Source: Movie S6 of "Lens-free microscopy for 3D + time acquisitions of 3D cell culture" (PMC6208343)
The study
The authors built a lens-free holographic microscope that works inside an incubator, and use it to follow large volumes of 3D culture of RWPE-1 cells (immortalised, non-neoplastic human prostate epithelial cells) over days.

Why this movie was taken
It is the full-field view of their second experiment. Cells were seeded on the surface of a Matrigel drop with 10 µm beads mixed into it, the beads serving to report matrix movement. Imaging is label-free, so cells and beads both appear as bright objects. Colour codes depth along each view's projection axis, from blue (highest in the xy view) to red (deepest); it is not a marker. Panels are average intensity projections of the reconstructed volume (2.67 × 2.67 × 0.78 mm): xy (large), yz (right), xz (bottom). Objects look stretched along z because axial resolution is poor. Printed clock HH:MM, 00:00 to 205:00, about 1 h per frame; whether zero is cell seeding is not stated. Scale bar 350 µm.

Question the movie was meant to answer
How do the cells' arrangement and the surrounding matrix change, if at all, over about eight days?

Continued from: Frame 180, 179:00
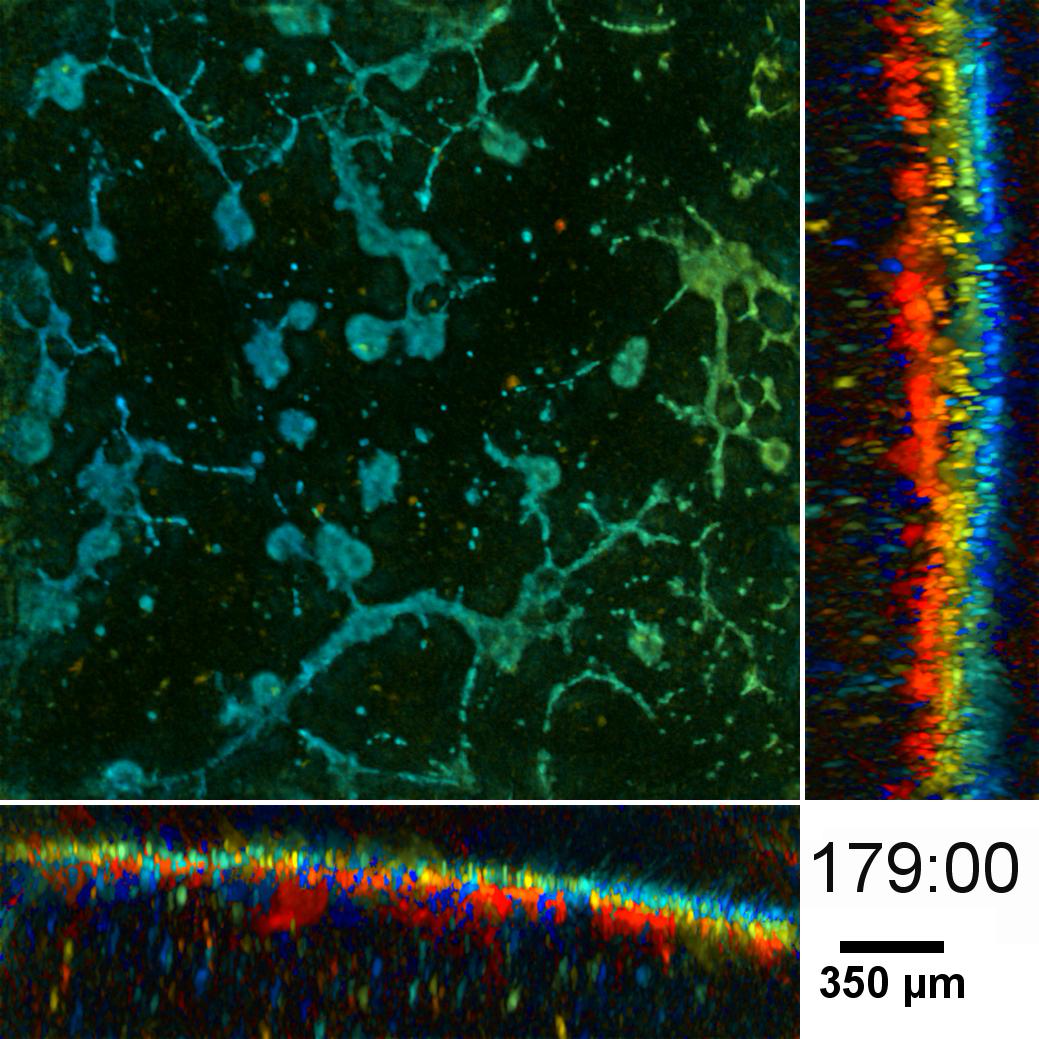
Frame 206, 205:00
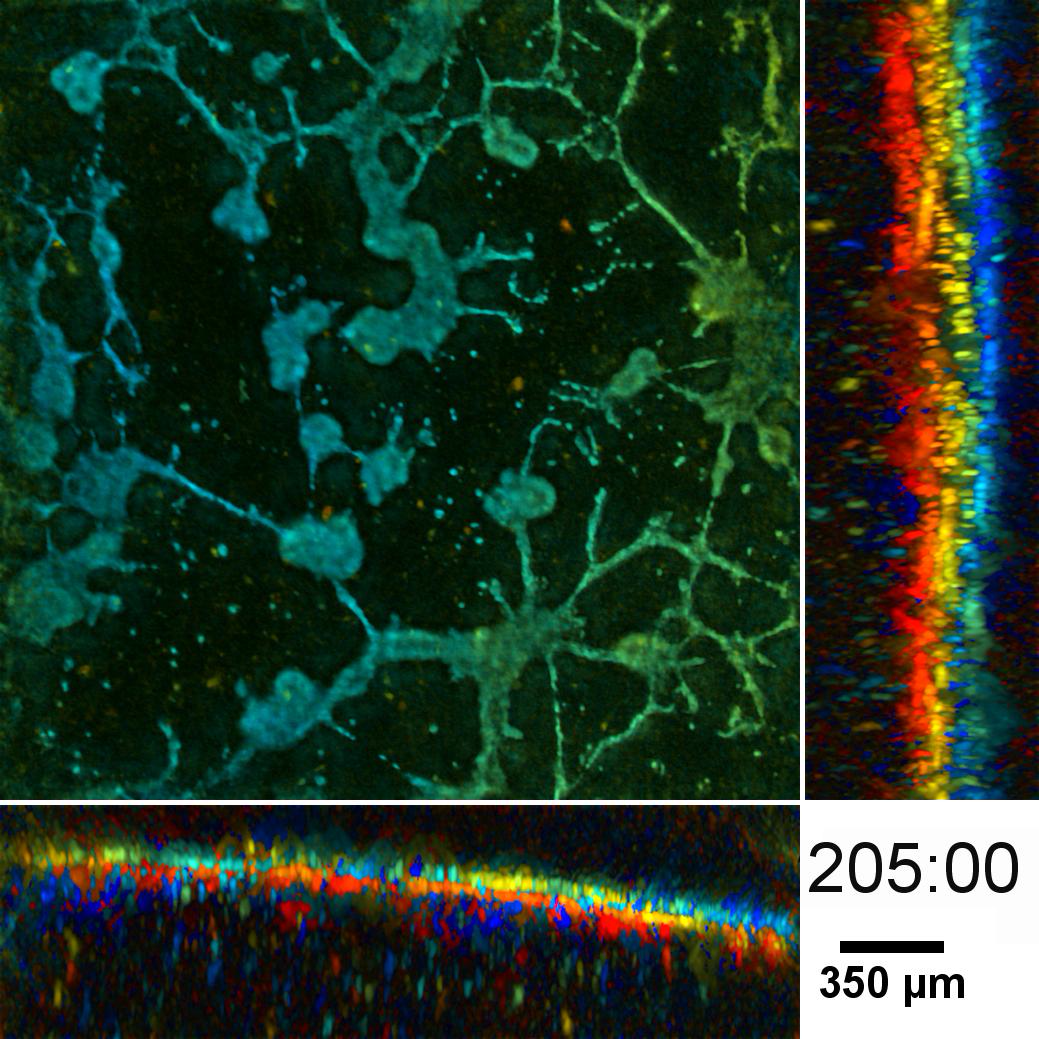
The surface cells have now joined most of their separate cords into a nearly continuous network spanning the field, although its weakest links still open and close. The right-hand and central systems first touch around 184:00, part, join again around 190–192:00 and from about 197:00, show a gap near 203:00, and are linked by a thin beaded chain at 205:00. Chains also reach from the upper cords to the right-hand mass, merging by about 198:00 into one straight strand, perhaps under tension. A thin left-hand arm touches the body above the lower cord around 192:00, withdraws by 198:00 and reaches it again by 205:00, while that body's neck to the cord narrows, suggesting opposing pulls.

Nodes thicken as links form: paired clumps fuse, the gap in the upper-central cord fills, and right-hand loops partly close. Recruitment, division and contact tightening probably all contribute. A formerly isolated round body sends out thin arms, so such clumps remain active.

The surface sinks roughly another 20 µm. The few probable beads still trackable below and left of the lower cord move about 16 µm rightward, toward its thick central node, while those in the upper part move only about 2 µm. Uniform drift cannot explain that difference; pulling by the node or shear of the gel could.

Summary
RWPE-1 cells on a laminin-rich gel probably build tissue by balancing actomyosin pull against E-cadherin contacts and integrin grip. They began dispersed (00:00). By 26:00 the surface objects were larger; the surface layer had risen until about 15–20:00 while deep objects sank, as swelling gel might do. From about 39:00 small groups and chains formed, then repeatedly stretched, shortened and broke. A persistent cord existed by 69:00. By 95–100:00 a cord about 700 µm long had assembled on the right flank within hours, too fast for division alone. At 128–134:00 a cluster at the end of the crease drew a cord tip and nearby surface bodies toward it by about 90–180 µm, probably by contraction. Cords joined into assemblies of about 1 mm by 155:00 and almost 2 mm by 179:00. Thin bridges often failed, while surviving junctions thickened, probably by recruitment, contact tightening and division. The right-hand and central systems first touched around 184:00, then parted and rejoined; a nearly continuous network spanned the field by 205:00. Meanwhile the surface sank by roughly 190–225 µm after 26:00, slightly more on the right.

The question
The movie answers clearly for the cells and partly for the matrix. Scattered objects (00:00) become small groups (52:00), separate cords (104:00), branched assemblies (155:00) and a field-spanning network (205:00). The matrix also changes: the surface rises, then sinks throughout, more than half of it before 104:00, and the crease shifts, straightens and fades. Deep probable beads barely sink after 52:00, so the upper gel thins. Until about 128:00 beads show only a shared, fanning rightward creep, with no gathering. Afterwards movement becomes local: surface bodies converge at 128–134:00, deep beads near that cord shift by several micrometres, and lower-left beads later move toward the lower cord's junction several times farther than those above. Traction is the likeliest cause of the sudden event, which the authors' clip of that site also attributes to it. For the slow sinking and creep, settling, digestion and pulling cannot be separated, because beads and cells are unlabelled and there is no cell-free control.

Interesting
1. Beaded, single-file chains often precede cords, and bridges repeatedly fail and re-form (138–205:00). Cells may follow strained or remodelled matrix and probe for partners, with contact strength deciding which links survive. In airway muscle cells on collagen-containing Matrigel, traction carried through the gel guides such mesh formation (PMC11118126). I am confident of the sequence here, unsure of the mechanism. Test with labelled nuclei and E-cadherin, bead-based strain mapping, myosin inhibition and laser cutting of bridges.

2. Round bodies, stable for days, later join cords or send out arms (171–205:00). Acinus-like clumps may be a reversible state, triggered by neighbours or matrix change. I am fairly sure of the behaviour, but their internal structure is unseen. Test by confocal imaging of polarity and basement-membrane markers, and by placing cords near isolated clumps.

3. At 128–134:00 bodies hundreds of micrometres apart approach one cluster within hours, while deep beads move only several micrometres. Pull may be confined to the shallow gel, already loosened: by 104:00 the lower crease had moved some 200 µm rightward, against tens of micrometres for deep beads. I am sure of the movement, fairly sure of traction. Test with myosin inhibition, laser ablation of the cluster, cell-free gels and distinguishable beads at set depths.

